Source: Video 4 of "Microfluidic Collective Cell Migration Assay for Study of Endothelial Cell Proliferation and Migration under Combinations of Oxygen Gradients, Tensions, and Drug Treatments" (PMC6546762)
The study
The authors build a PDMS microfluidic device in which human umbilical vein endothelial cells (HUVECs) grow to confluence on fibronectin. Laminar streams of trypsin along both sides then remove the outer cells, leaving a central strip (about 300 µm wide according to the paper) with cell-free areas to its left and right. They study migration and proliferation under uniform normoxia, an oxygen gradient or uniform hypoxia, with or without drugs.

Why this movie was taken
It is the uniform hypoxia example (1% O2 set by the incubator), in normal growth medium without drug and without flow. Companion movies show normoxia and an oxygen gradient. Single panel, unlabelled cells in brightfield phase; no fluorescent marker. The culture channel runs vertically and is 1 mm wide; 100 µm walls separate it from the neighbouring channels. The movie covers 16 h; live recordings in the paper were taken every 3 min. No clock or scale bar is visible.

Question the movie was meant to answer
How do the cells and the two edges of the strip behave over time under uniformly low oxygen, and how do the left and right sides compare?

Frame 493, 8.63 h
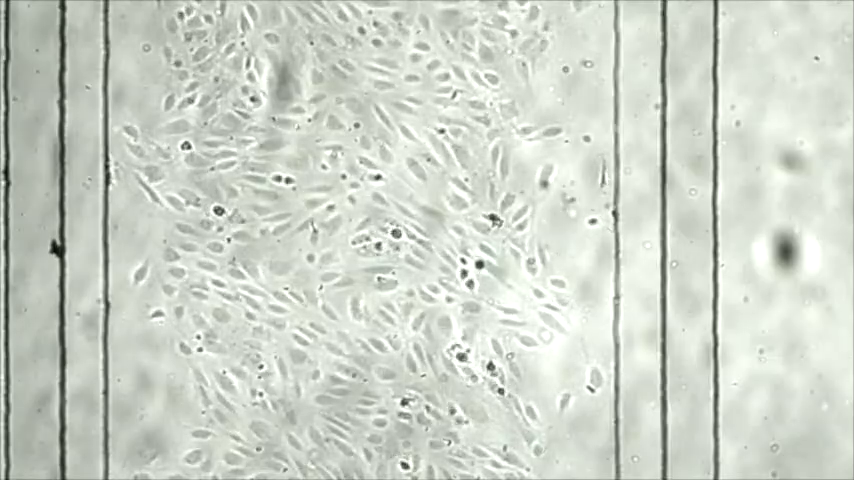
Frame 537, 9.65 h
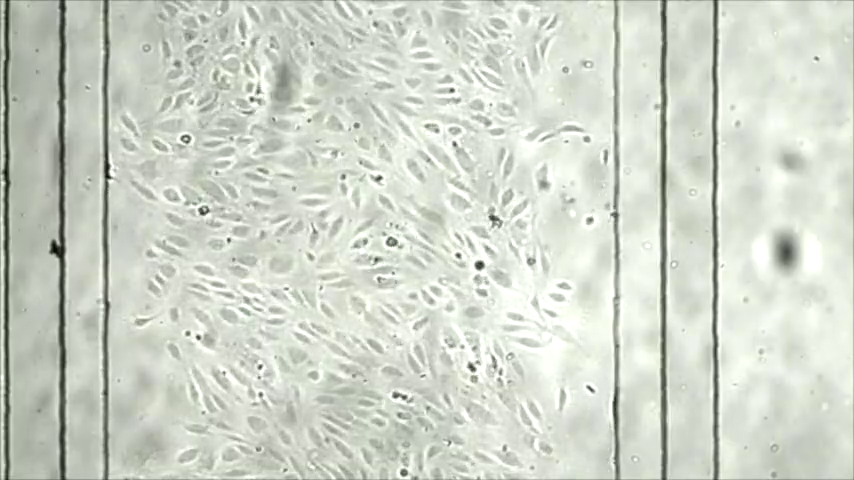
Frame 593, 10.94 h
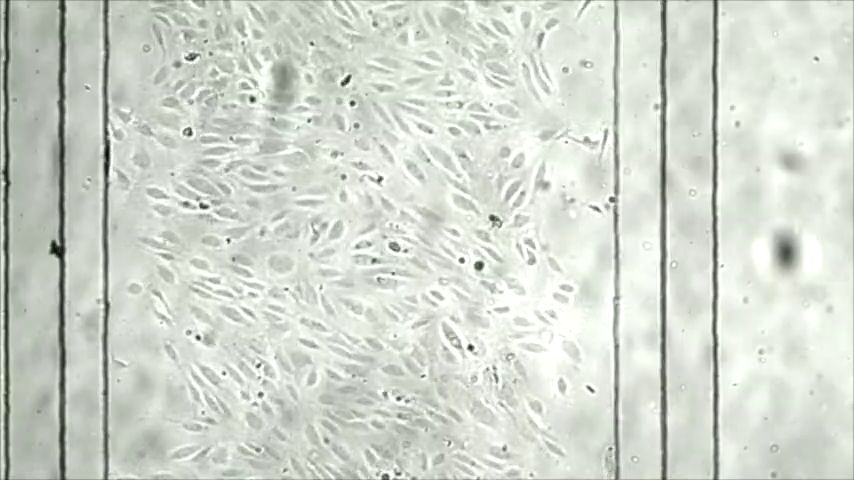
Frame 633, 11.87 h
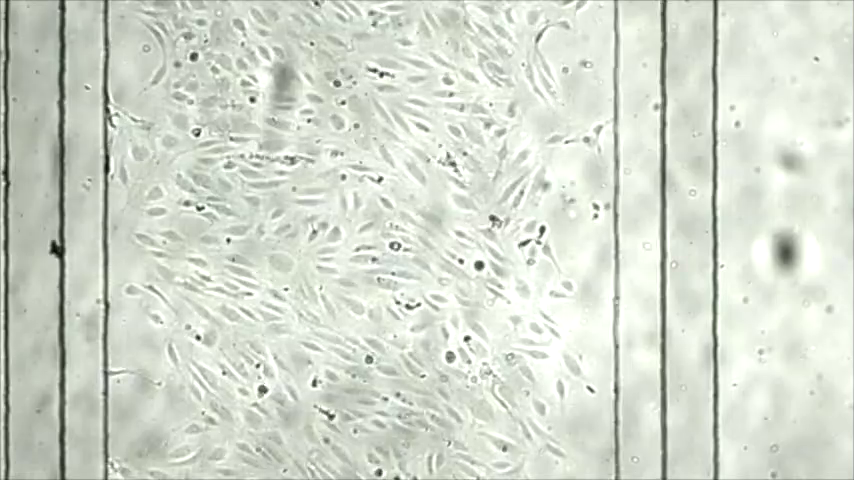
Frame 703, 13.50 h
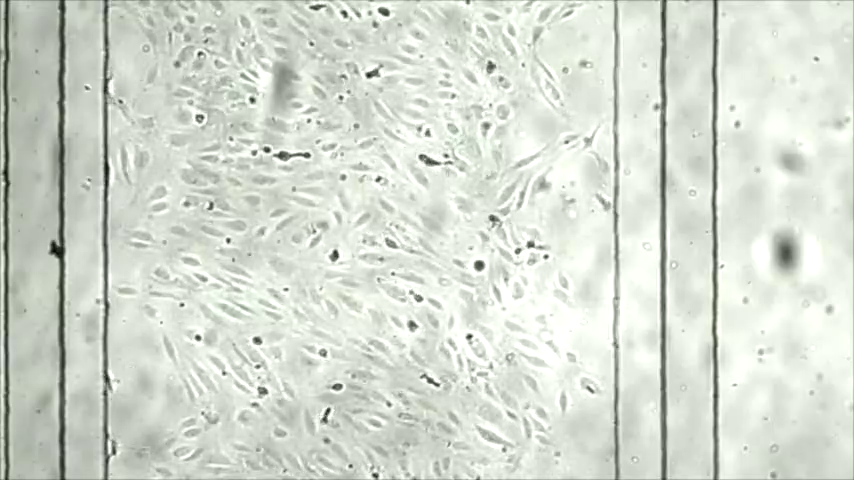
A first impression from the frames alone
Death rises at a similar clock time in both oxygen conditions. Seen here: dark bodies rise from about 35 to over 50 within the hour before 11.87 h, at widely separated sites. The normoxic comparison already reported in the notes gains fragmented cells at about 10.5-12 h. Inference: a shared timed cause is likelier than oxygen, such as delayed consequences of trypsin, exhaustion of medium in a small channel without flow, or light exposure. Known: static microchannels can deplete nutrients and gather waste. The shared timing is more informative than the similar final counts, because it points to a common threshold. One strip per condition leaves coincidence open.

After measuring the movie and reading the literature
Death bursts in two strips, but no shared clock
In one low-oxygen and one normal-oxygen strip of blood-vessel cells, 12 of 26 and 13 of 30 scored cell collapses fell within a single hour, but those hours are about an hour apart, a third strip shows no such burst, and the cause is untested.

The claim under test was that death starts at a shared clock time in both oxygen conditions because of a common threshold. It needed replicate strips, and independent changes of medium, light and time since trypsin; none exists here. What can be tested came out mostly against it.

The rise in the hypoxic strip is real. Spread cells break in place into beads within a few frames and shrink into dark bodies that persist for hours, while static regions stay equally sharp. It looks like apoptosis, but no marker was used.

I scored shuffled crops from all three movies, separating collapse from division and moving debris. In hypoxia 12 of 26 collapses fall in the hour from 11.18 h; in normoxia 13 of 30 in the hour from 10.49 h. Both exceed an even or rising rate. The gradient strip has 26 collapses and no burst (best hour 5 of 26, p=0.85). Hypoxia also has 5 collapses at 7.2-7.7 h and 5 after 14.7 h. The two burst medians differ by 1.15 h (p=0.002), and two random bursts would lie this close in 17-24% of cases. So bursts occur in 2 of 3 strips, but a shared clock is not shown. One person scored, and movie contrast was recognisable.

A handling disturbance is a partial lead only. The normoxic field shifts abruptly at 8.2-8.4 h while the whole sheet changes look; no collapse occurs in the 4 h before 8.3 h, and 20 in the 4 h after. Methods place everything in one incubator, with some samples imaged at the 8th hour. But the gradient strip, with a larger jolt, had 9 collapses in the 4 h before and 9 in the 4 h after, and the hypoxic strip shows no jolt at all.

I therefore rank unrelated strip-specific bursts first (about 40%), handling second (30%), a common timer third (20%), artefact or division last. The cause is untested throughout.

The source paper, with all six figures and the supplement text examined, reports migration and cell-number ratios, never death timing. The nearest known result opened is latent death hours after a scratch wound in an epithelial sheet, in a paper using the same trypsin laminar-flow method. What remains new is small: the timing of the bursts in these two strips. The practical lesson is to score death over time in replicates and log incubator openings before comparing oxygen conditions.

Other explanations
1) Handling or incubator disturbance around 7-8 h, death some hours later (about 30%). For: normoxia has an abrupt static-field shift at 8.2-8.4 h (up to about 1.5 px) while the sheet changes look, with 0 collapses in the 4 h before 8.3 h and 20 in the 4 h after; gradient has a jolt of about 3 px at 7.2-8.1 h. Methods: everything stood in one incubator and some samples were imaged at the 8th hour. Normoxia and gradient drift at the start and have 7 of 30 and 7 of 26 collapses before 4.5 h, against 1 of 26 in hypoxia. Against: the gradient, with the largest jolt, had 9 collapses in the 4 h before 7.2 h and 9 in the 4 h after, so no rise; hypoxia shows no jolt, only a slow sub-pixel drift reversal and brightening from about 8 h, yet bursts 3 h later. So the jolt-then-burst sequence holds in 1 of 2 jolted strips. Noticed after the fact; no temperature record.
2) Common oxygen-independent timer: trypsin delay, spent medium, light (about 20%). For: bursts at both 1% and 20% O2. Against: gradient strip with the same stated trypsin, static medium and 16 h period has no burst; collapses fall off after 12.5 h in normoxia and pause 12.5-14.7 h in hypoxia, unlike steady depletion. The late hypoxic return (5 events) partly favours depletion. Burst cells are mostly interior (x 250-535 px hypoxia, 289-435 px normoxia), not at trypsinised borders. Trypsin-to-imaging time is not given exactly.
3) Focus, contrast, compression or scoring artefact (about 7%): normoxic contrast dips at 8.5-10 h and recovers, and keyframes may bunch onsets; but in-place collapse is visible.
4) Division rounding (about 3%): scored divisions 12, 2 and 5; only 1 (11.6 h) falls in the hypoxic burst.

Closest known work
PMC3167843 (opened, passages): nearest known. Laminar-flow trypsin wounding of an epithelial sheet, called 'damage free', and its Fig. S2 reports latent cell death hours after a scratch (0, 2, 5 h). Same: delayed death after creating a free edge. Differs: scratch rather than trypsin, at the wound, earlier, epithelial. PMC3720612 (opened, passages): WI26 cells 5 days at 25 C then rewarmed, many dying by 24 h; a far stronger insult. PMC6546762 (source, opened): same strips, no death timing. Only search openings seen: PMC6934480 (fibroblast trypsin flow wound), PMC3402439 (oxidative insult spreading in endothelium), PMC10908842 (hypoxia/glucose and migration). Left as new: only the timing of the bursts in these 2 strips.

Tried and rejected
Corrected from my first version: gradient deaths do not stop after its jolt (7.64 and 8.02 h in the full set), hypoxia does have one early death (4.31 h), and dying in hypoxia resumes at 14.7 h. The before/after-jolt count went against handling in the gradient, so handling is no longer my lead.
Raw dark-blob counts follow whole-sheet contrast (normoxia 8.5 h, gradient 7 h) and were not used as death counts. The first onset detector (152/222/187 candidates) mixed debris and divisions, and its half-hourly counts show much weaker peaks; replaced by stricter detection and shuffled scoring, rechecked at looser thresholds (8 more deaths, same bursts). Thinning close neighbours left 9 and 10 in the peak hour bin. No focus jump found in hypoxia. Searches for door opening, medium depletion and burst-like endothelial death gave no direct match.

